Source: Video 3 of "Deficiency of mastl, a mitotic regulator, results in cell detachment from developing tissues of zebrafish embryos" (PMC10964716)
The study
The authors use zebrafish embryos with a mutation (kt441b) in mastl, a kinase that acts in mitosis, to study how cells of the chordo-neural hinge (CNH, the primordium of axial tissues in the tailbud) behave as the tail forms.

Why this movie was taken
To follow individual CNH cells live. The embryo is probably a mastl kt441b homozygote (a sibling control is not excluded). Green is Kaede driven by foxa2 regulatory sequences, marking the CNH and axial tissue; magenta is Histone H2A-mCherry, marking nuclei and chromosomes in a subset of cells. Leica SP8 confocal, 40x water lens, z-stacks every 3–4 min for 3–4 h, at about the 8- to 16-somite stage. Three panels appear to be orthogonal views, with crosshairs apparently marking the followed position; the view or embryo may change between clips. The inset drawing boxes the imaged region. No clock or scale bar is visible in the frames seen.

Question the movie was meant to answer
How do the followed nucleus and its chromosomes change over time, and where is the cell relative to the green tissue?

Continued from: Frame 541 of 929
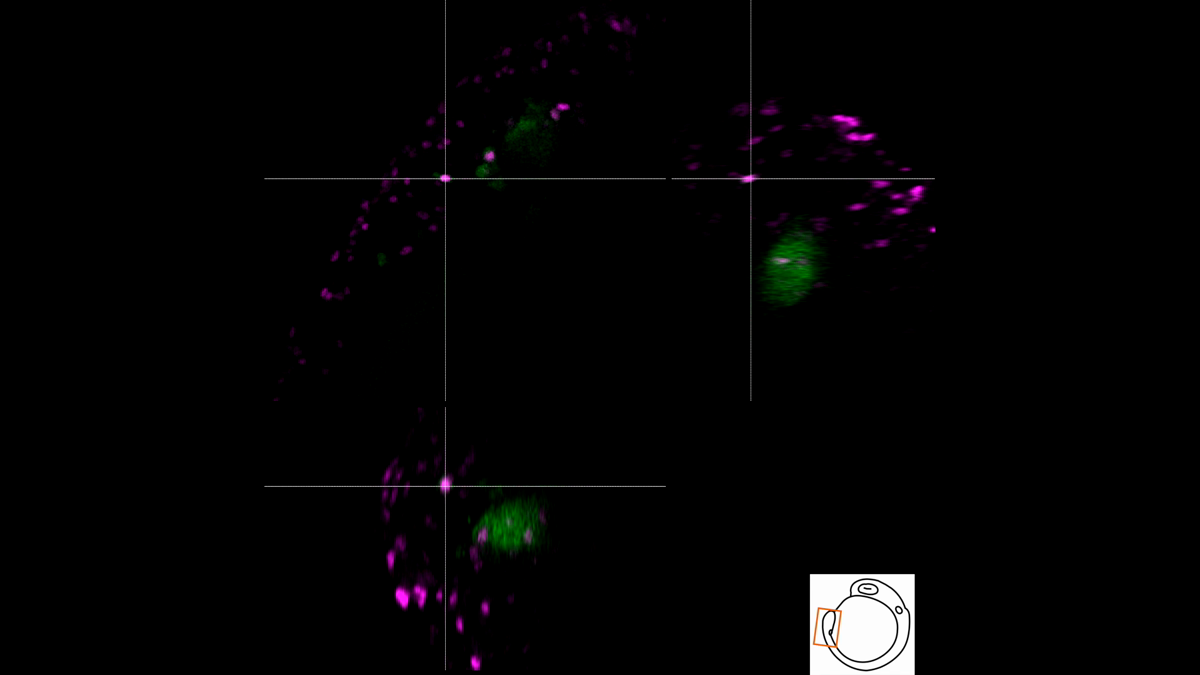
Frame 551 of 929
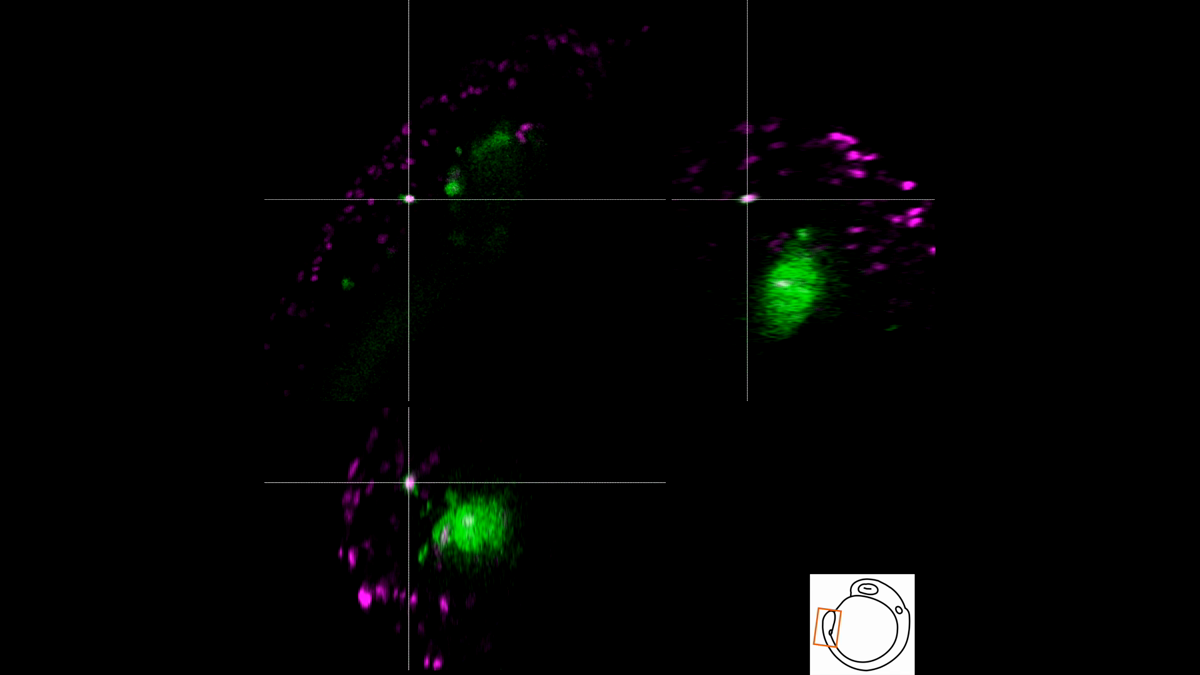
The followed cell holds its place outside the axial primordium. In cross-section its sideways gap to the Kaede rod and its height above it are essentially unchanged, and labelled nuclei in both tissues move with it, so the displacement of the whole field is stage drift or reframing rather than migration.

Kaede brightens abruptly in the rod, the displaced bodies and the followed cell together, too broadly for new foxa2-driven synthesis; a gain or display change is likelier. It nevertheless shows that the cell still holds Kaede around its compact chromatin, so its earlier fading should not be read as loss of foxa2-lineage identity.

The brighter signal also exposes small Kaede-positive pieces along the rod's flank, some reaching toward the followed cell. At least some were faintly present before, so they are probably not newly shed. They may be displaced cells cut in section, thin processes or fragments of dying cells. The Kaede body near the tip keeps only weak H2A, probably because its nucleus lies partly out of plane. No division or fragmentation of the followed chromatin is resolved.

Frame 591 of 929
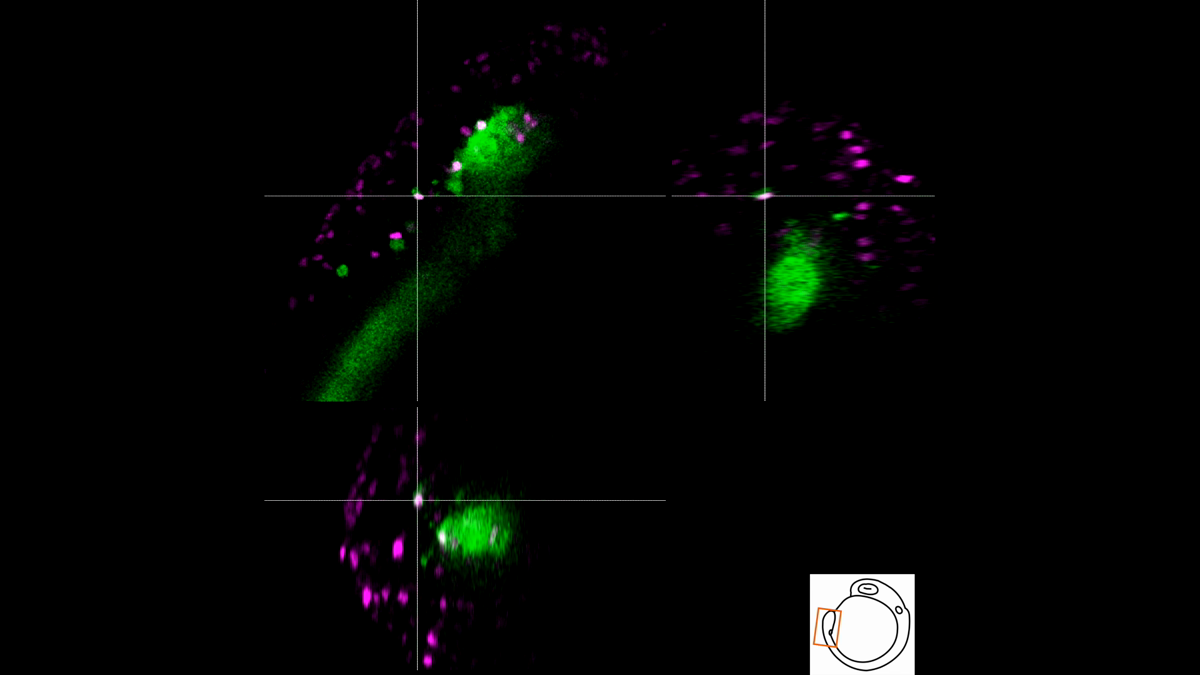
The followed cell is sinking back toward the level of the axial primordium's upper face, without rejoining it. In cross-section it holds its height at first, then drops in two steps, moving farther than the rod itself while the bright deep flanking nuclei barely move. Its sideways gap to the Kaede tissue narrows only slightly. Another reversal in depth fits wandering or pushing by neighbours better than steady extrusion.

The rod's strong late Kaede in the main view comes mainly from the plane descending with the cell, because its cross-section stays similarly bright.

The nucleated Kaede body near the tip, probably the other daughter, now adjoins the rod in this deeper plane. In the companion recording it sits against the rod's upper lateral edge, so that cell appears to be returning to the primordium while the followed one stays apart. Farther anterior, isolated Kaede bodies remain; one now abuts a bright, bar-like H2A signal, which could be a neighbouring nucleus or its own condensed chromatin.

The followed chromatin stays compact, with Kaede now mostly to one side and no division or fragmentation resolved.

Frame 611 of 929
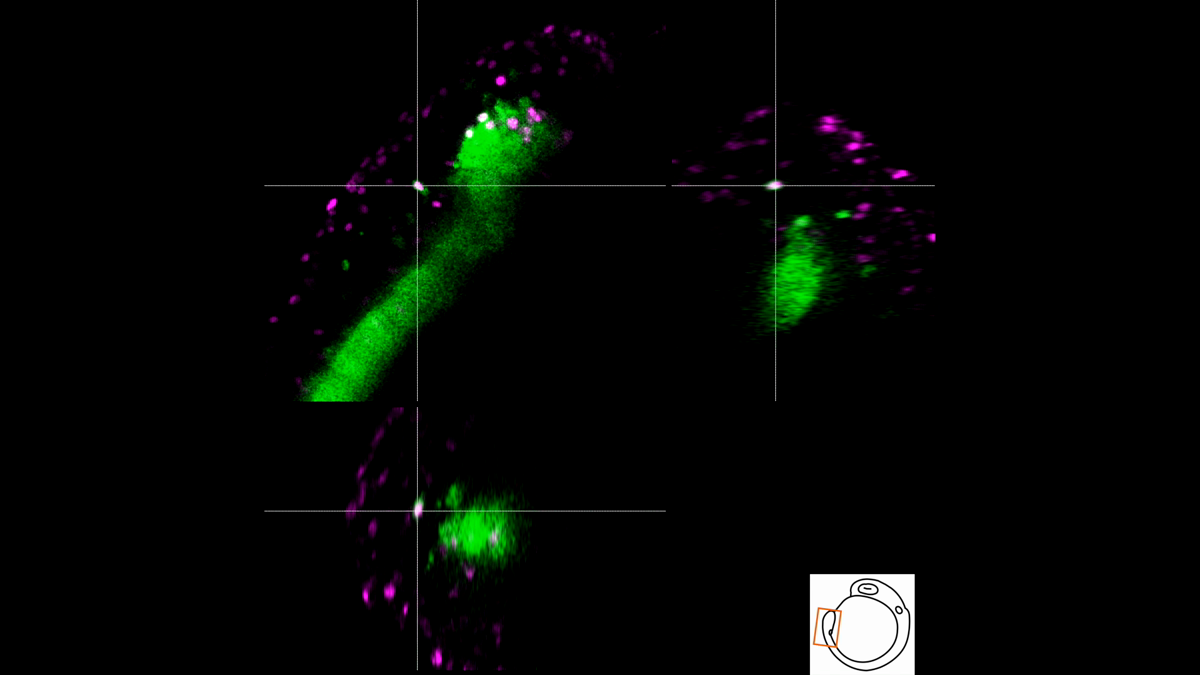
The followed cell sinks further, from above the axial primordium to level with its upper part, but stays separate from it. In cross-section it descends more than the rod does, mostly in the later half, while its sideways gap barely changes. It also advances posteriorly almost in step with labelled nuclei at the tip, so tissue flow could explain that advance; the extra descent suggests wandering or pushing by neighbours.

Kaede shifts from the lateral to the medial-anterior side of its compact chromatin. The nucleus may be turning within the cell or the cytoplasm repositioning, although a separate Kaede-positive piece touching it is possible. No division or fragmentation is resolved.

The descending plane also explains the rod's stronger Kaede and the near-simultaneous fading of the anterior Kaede body and its H2A bar. They lie at similar depth, but this does not prove one cell. Compact H2A bodies newly seen at the tip, including a close pair, probably entered the plane; division is unproven. A rounded Kaede bulge newly cut on the rod's upper face may be another protruding cell.

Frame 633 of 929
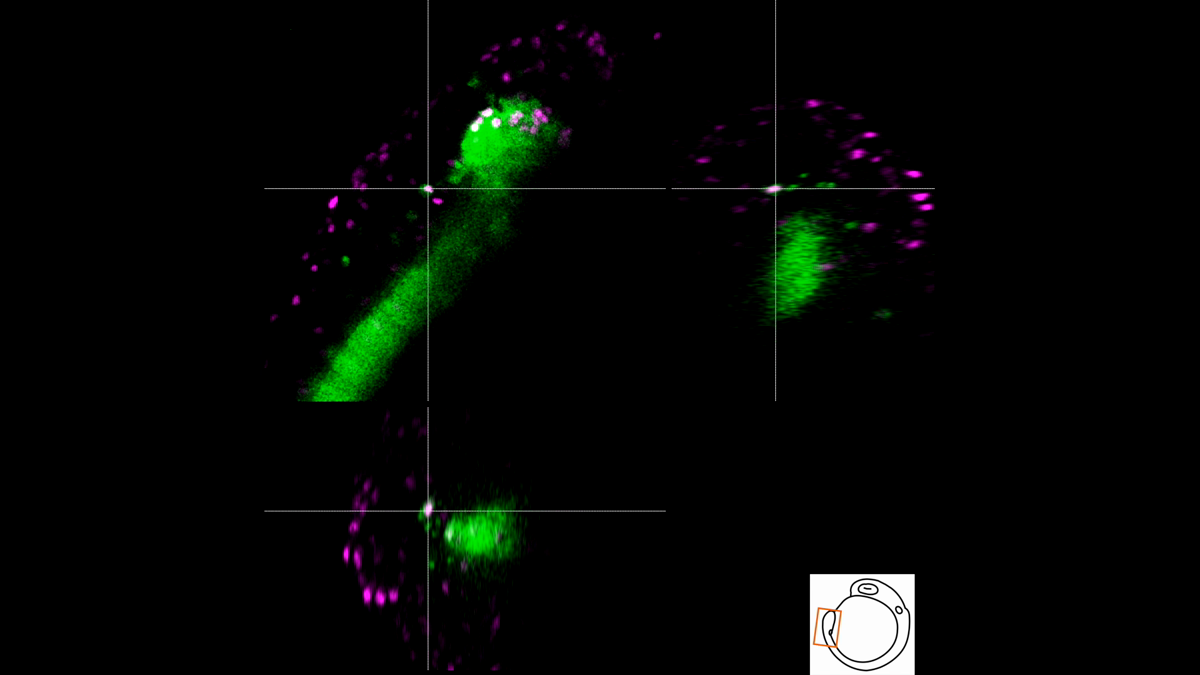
The followed cell turns back toward the axial primordium, moving medially through both halves of the interval without touching it. Its sideways gap to the Kaede rod narrows modestly in cross-section, while nearby flanking nuclei hardly shift and it closes on the H2A-labelled neighbour just anterior to it. It also drops slightly behind the advancing tip, so uniform tissue flow cannot explain this movement. Active wandering or squeezing by neighbours fits better. Its descent has largely paused.

Small Kaede-positive pieces now line up from beside the cell into depth along the rod's flank. They could be a thin process, fragments of dying cells or slices of other displaced cells; continuity with the cell is unresolved. As the slice moved, similar pieces may simply have entered it, along with a bright, Kaede-associated nucleus at the rod's facing edge, while the upper bulge left.

Kaede reappears lateral to the followed chromatin, so its asymmetry is changeable. The chromatin remains compact, with no division or fragmentation resolved.

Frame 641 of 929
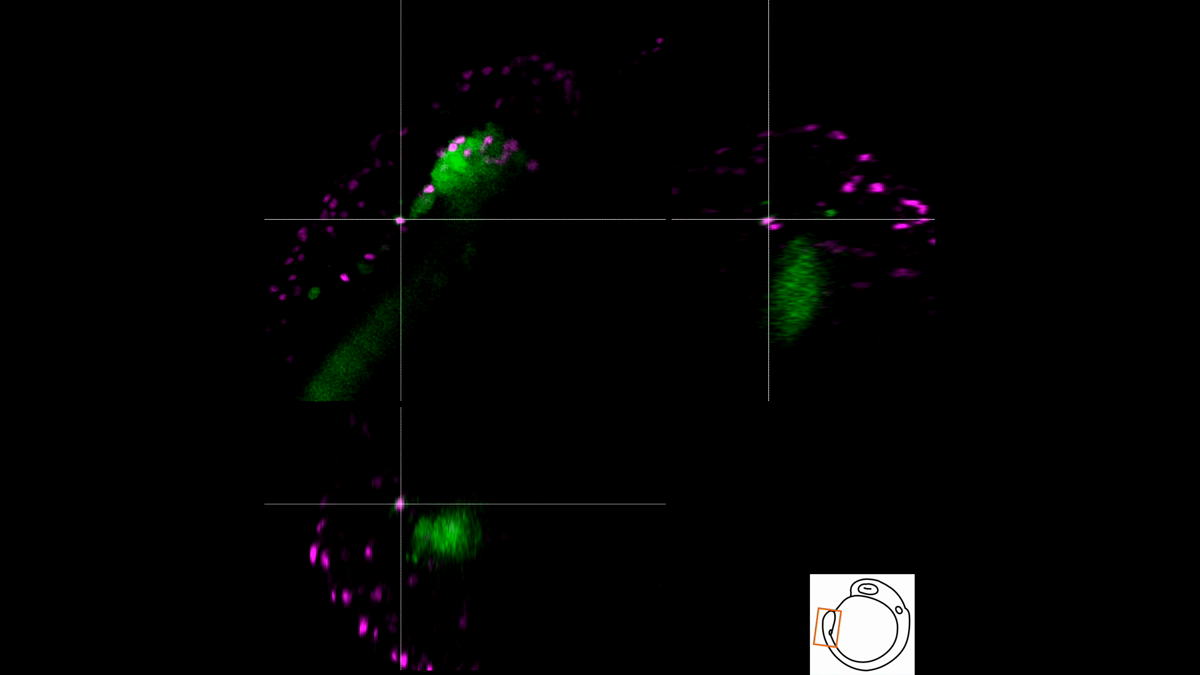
The followed cell comes slightly closer to the axial primordium's flank and turns upward again without rejoining it. In cross-section its sideways gap to the Kaede rod shrinks a little as it rises from the upper face to just above it. It also nears the neighbouring nucleus just anterior to it, which now lies slightly deeper. Most of its displacement is shared by the whole field, so only this small remainder suggests wandering or pushing. Its chromatin stays compact.

An elongated Kaede-positive body now extends from near the tip almost to the followed cell. The bright H2A at its rod-facing end matches the other daughter in the companion recording, where that nucleus rests on the rod's upper edge. The elongated body has only faint H2A of its own there, so it may be a separate cell wedged between the two daughters, or part of one of them. Ragged Kaede pieces already occupied this place, so the rising plane probably reveals it.

The anterior rod's fading reflects that plane change plus overall dimming, not foxa2 shutdown. The string of small pieces is largely lost from section, weakening the thin-process idea. At the tip, H2A curves around a Kaede-poor hollow, possibly nuclei around a lumen such as Kupffer's vesicle, or one enlarged cell.

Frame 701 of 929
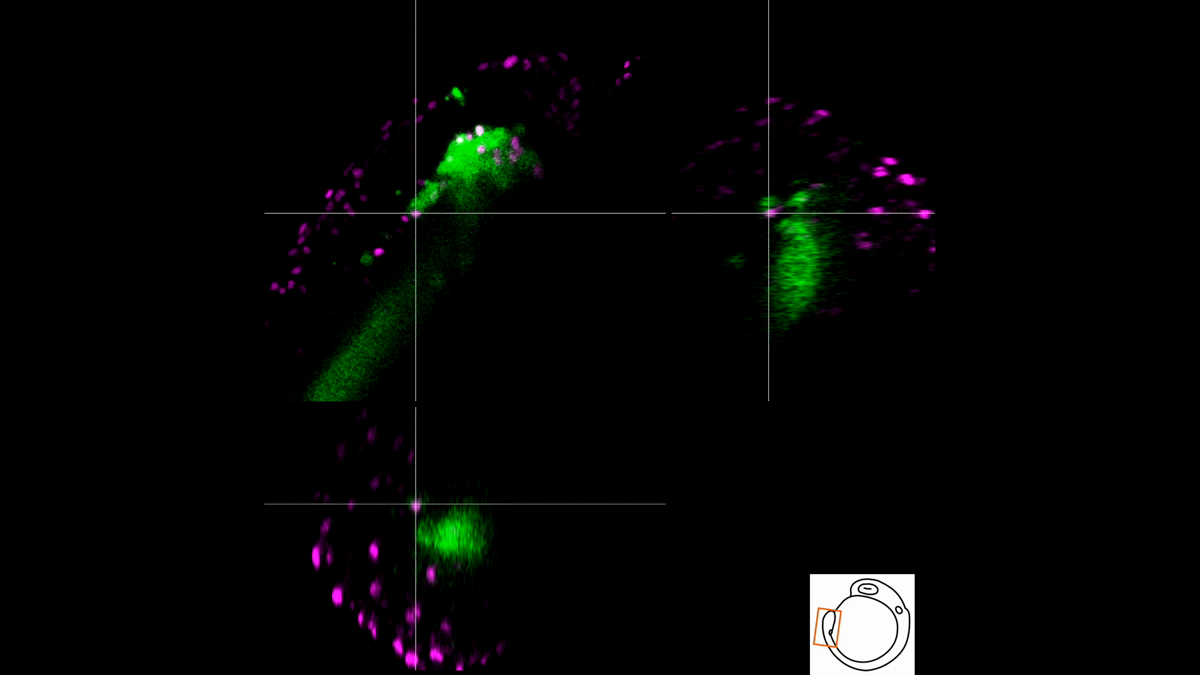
The followed cell resumes its return to the axial primordium and now reaches its upper edge. In cross-section the Kaede-free gap holds at first, then nearly closes in the later half, as the cell moves medially farther than the rod or the flanking nuclei. A nucleus that was just anterior is left lateral to it, so the cell seems to slip past a neighbour. Active migration, adhesion to the rod or squeezing could drive this. Contact is likely but re-entry is unproven: Kaede brightens late in the rod and displaced bodies together, probably a gain change, which also makes edges look closer.

The elongated Kaede-positive body now meets the cell and, in the side view, bridges toward the rod. It may be a neighbouring displaced cell or part of this one.

The followed chromatin looks paler late but stays a single body, probably partly out of plane; no division is resolved. A ragged Kaede body appears beyond the tip without clear H2A: a displaced or dying cell, its origin unseen. The curved H2A at the tip now separates into several bodies, favouring a group of nuclei over one enlarged cell.

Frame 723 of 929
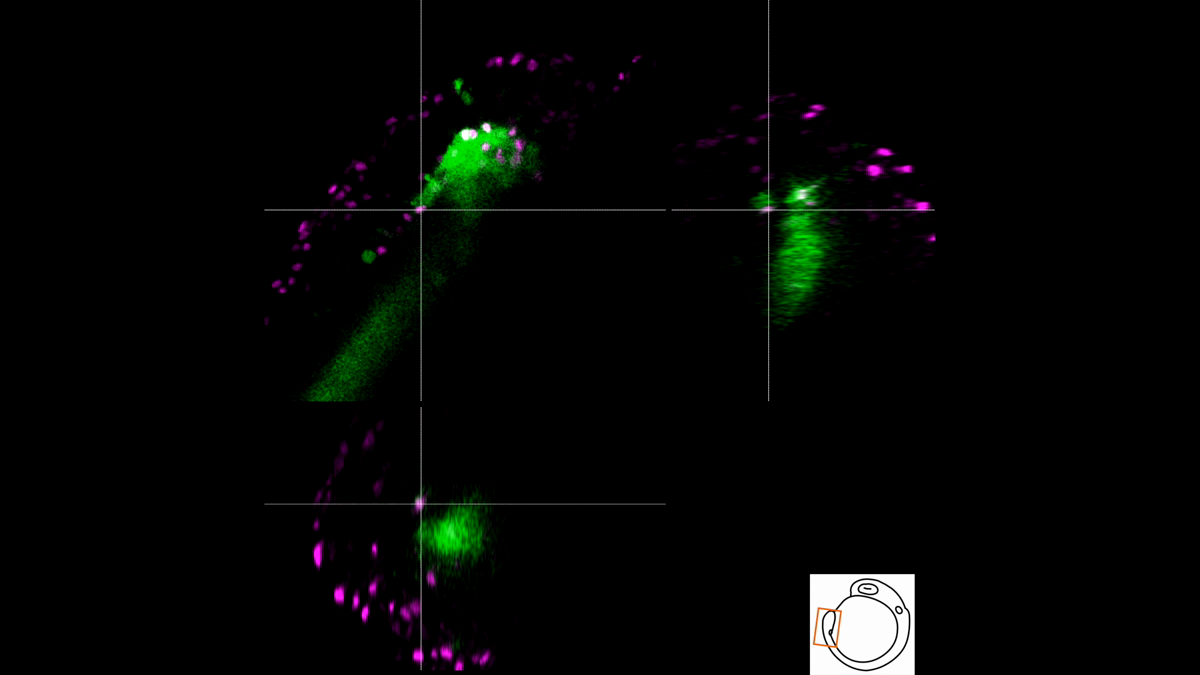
The followed cell holds its place at the upper shoulder of the axial primordium and edges slightly farther medially, but does not re-enter. In cross-section its nucleus now overlaps the rod's lateral edge in sideways position while staying just above it. Most of its displacement matches that of the tip nuclei and surface layer, so tissue flow may largely carry it. It still moves a little farther than the nucleus just anterior, leaving only a small remainder for active slipping or pushing.

In the side view, a Kaede-poor gap separates the cell from the rod, and the bridge I noted earlier is no longer evident, so lasting contact is unsupported. The elongated Kaede body stays beside it, looking thinner. Kaede-associated H2A appears in the rod there, probably because the slice moved medially with the cell.

Beyond the tip, the ragged Kaede body resolves late into two pieces without clear H2A. A fragmenting dying cell or two displaced cells shifting through the plane could explain this. The followed chromatin remains one compact, Kaede-associated body, with no division resolved.

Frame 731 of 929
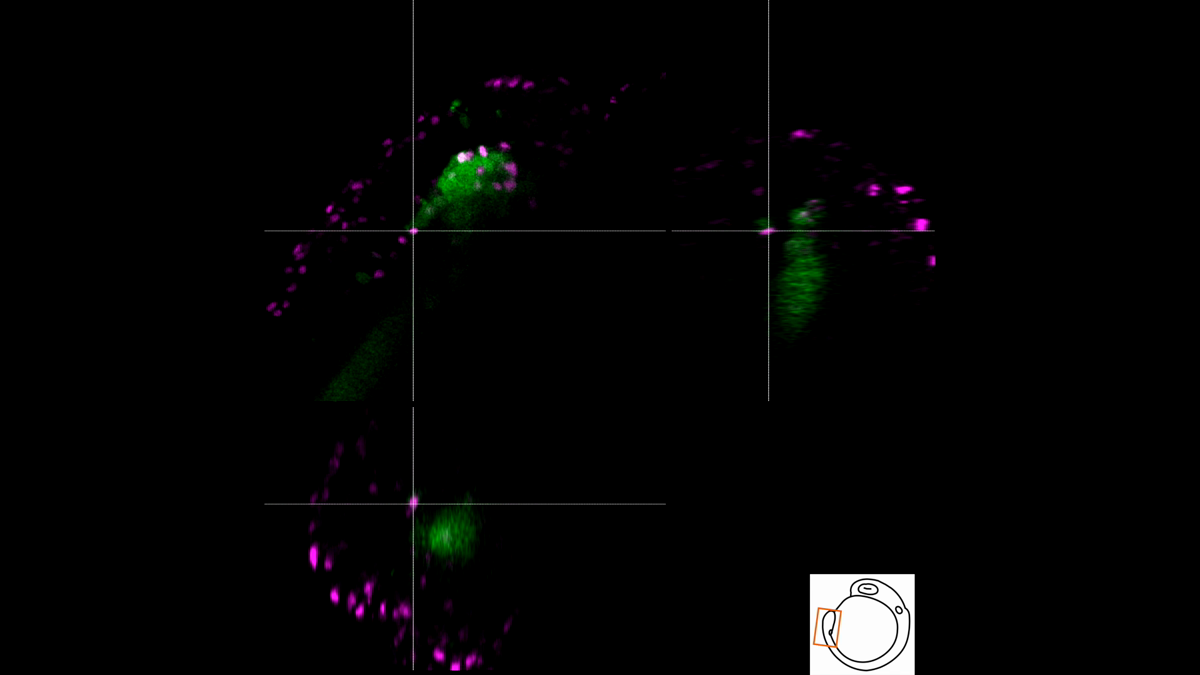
The followed cell stays just outside the axial primordium, and its medial return has paused or slipped back slightly. Its nucleus shares nearly all of its displacement with tip, flanking and surface nuclei, leaving only a small lateral remainder that could reflect pushing by neighbours or measurement scatter. In cross-section a narrow gap to the rod reappears, but Kaede dims in the rod and displaced bodies together while H2A persists, so the rod's edge may only seem to retreat. Such shared dimming points to bleaching, gain or display rather than foxa2 shutdown. The overlap I noted earlier was probably exaggerated by brighter Kaede.

The elongated Kaede body, with pale H2A inside, still tapers to the followed nucleus, whose chromatin remains one compact body without resolved division.

Beyond the tip, the ragged Kaede body now shows smaller rounded pieces, with another faint one nearby. Lacking clear H2A, they favour a fragmenting, dying cell, although a shifted section remains possible. At the tip, nuclei still border the Kaede-poor hollow.

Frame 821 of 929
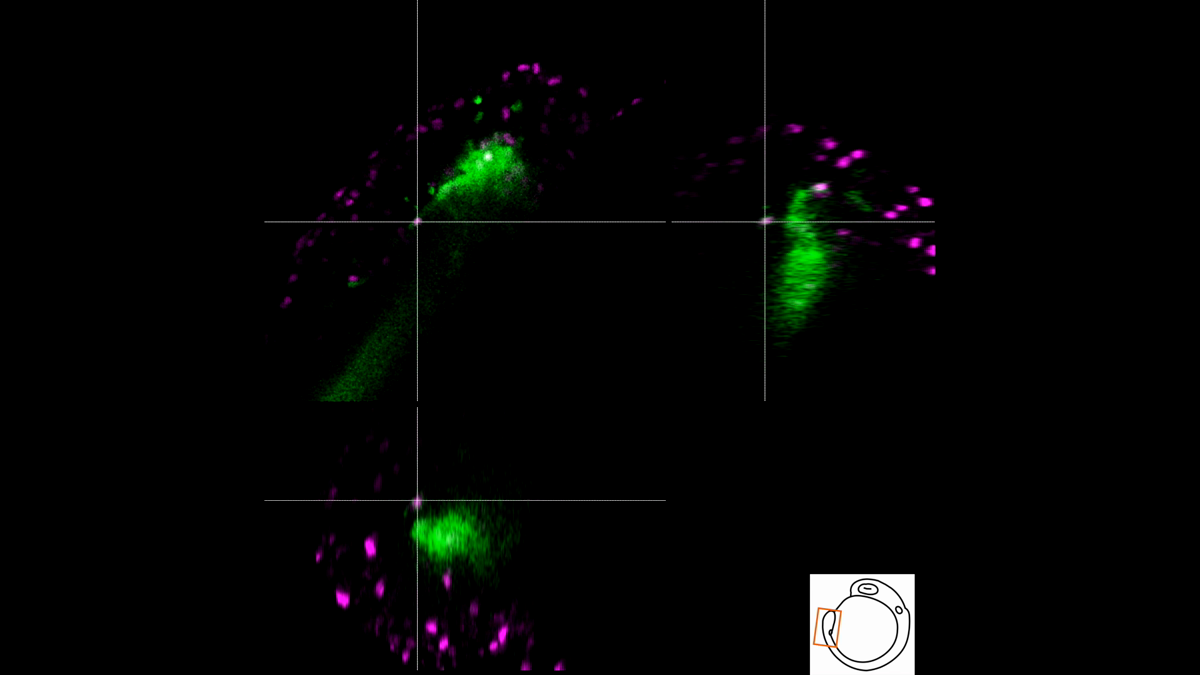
The followed cell now sits over the axial primordium's lateral edge, still without re-entering it. In cross-section the Kaede edge reaches beneath the nucleus early in the interval and stays there through a dimmer moment, so the later brightening cannot be the sole cause. The cell moves only slightly medially and lags a little behind the advancing tip, so it probably meets a broader, less-leaning part of the rod; rod tissue spreading beneath it is also possible. A Kaede-poor gap in depth remains.

Kaede brightens in the rod and displaced bodies together, again suggesting gain rather than foxa2 activation. The elongated body no longer clearly tapers to the followed nucleus; its Kaede now lies along the rod's flank, with small pieces nearby, favouring a neighbour, though the plane may have shifted.

Beyond the tip, the ragged body gives way to compact Kaede spots, one briefly overlapping H2A. That H2A makes my fragmentation reading less secure. The followed chromatin remains one compact body, with no division resolved.

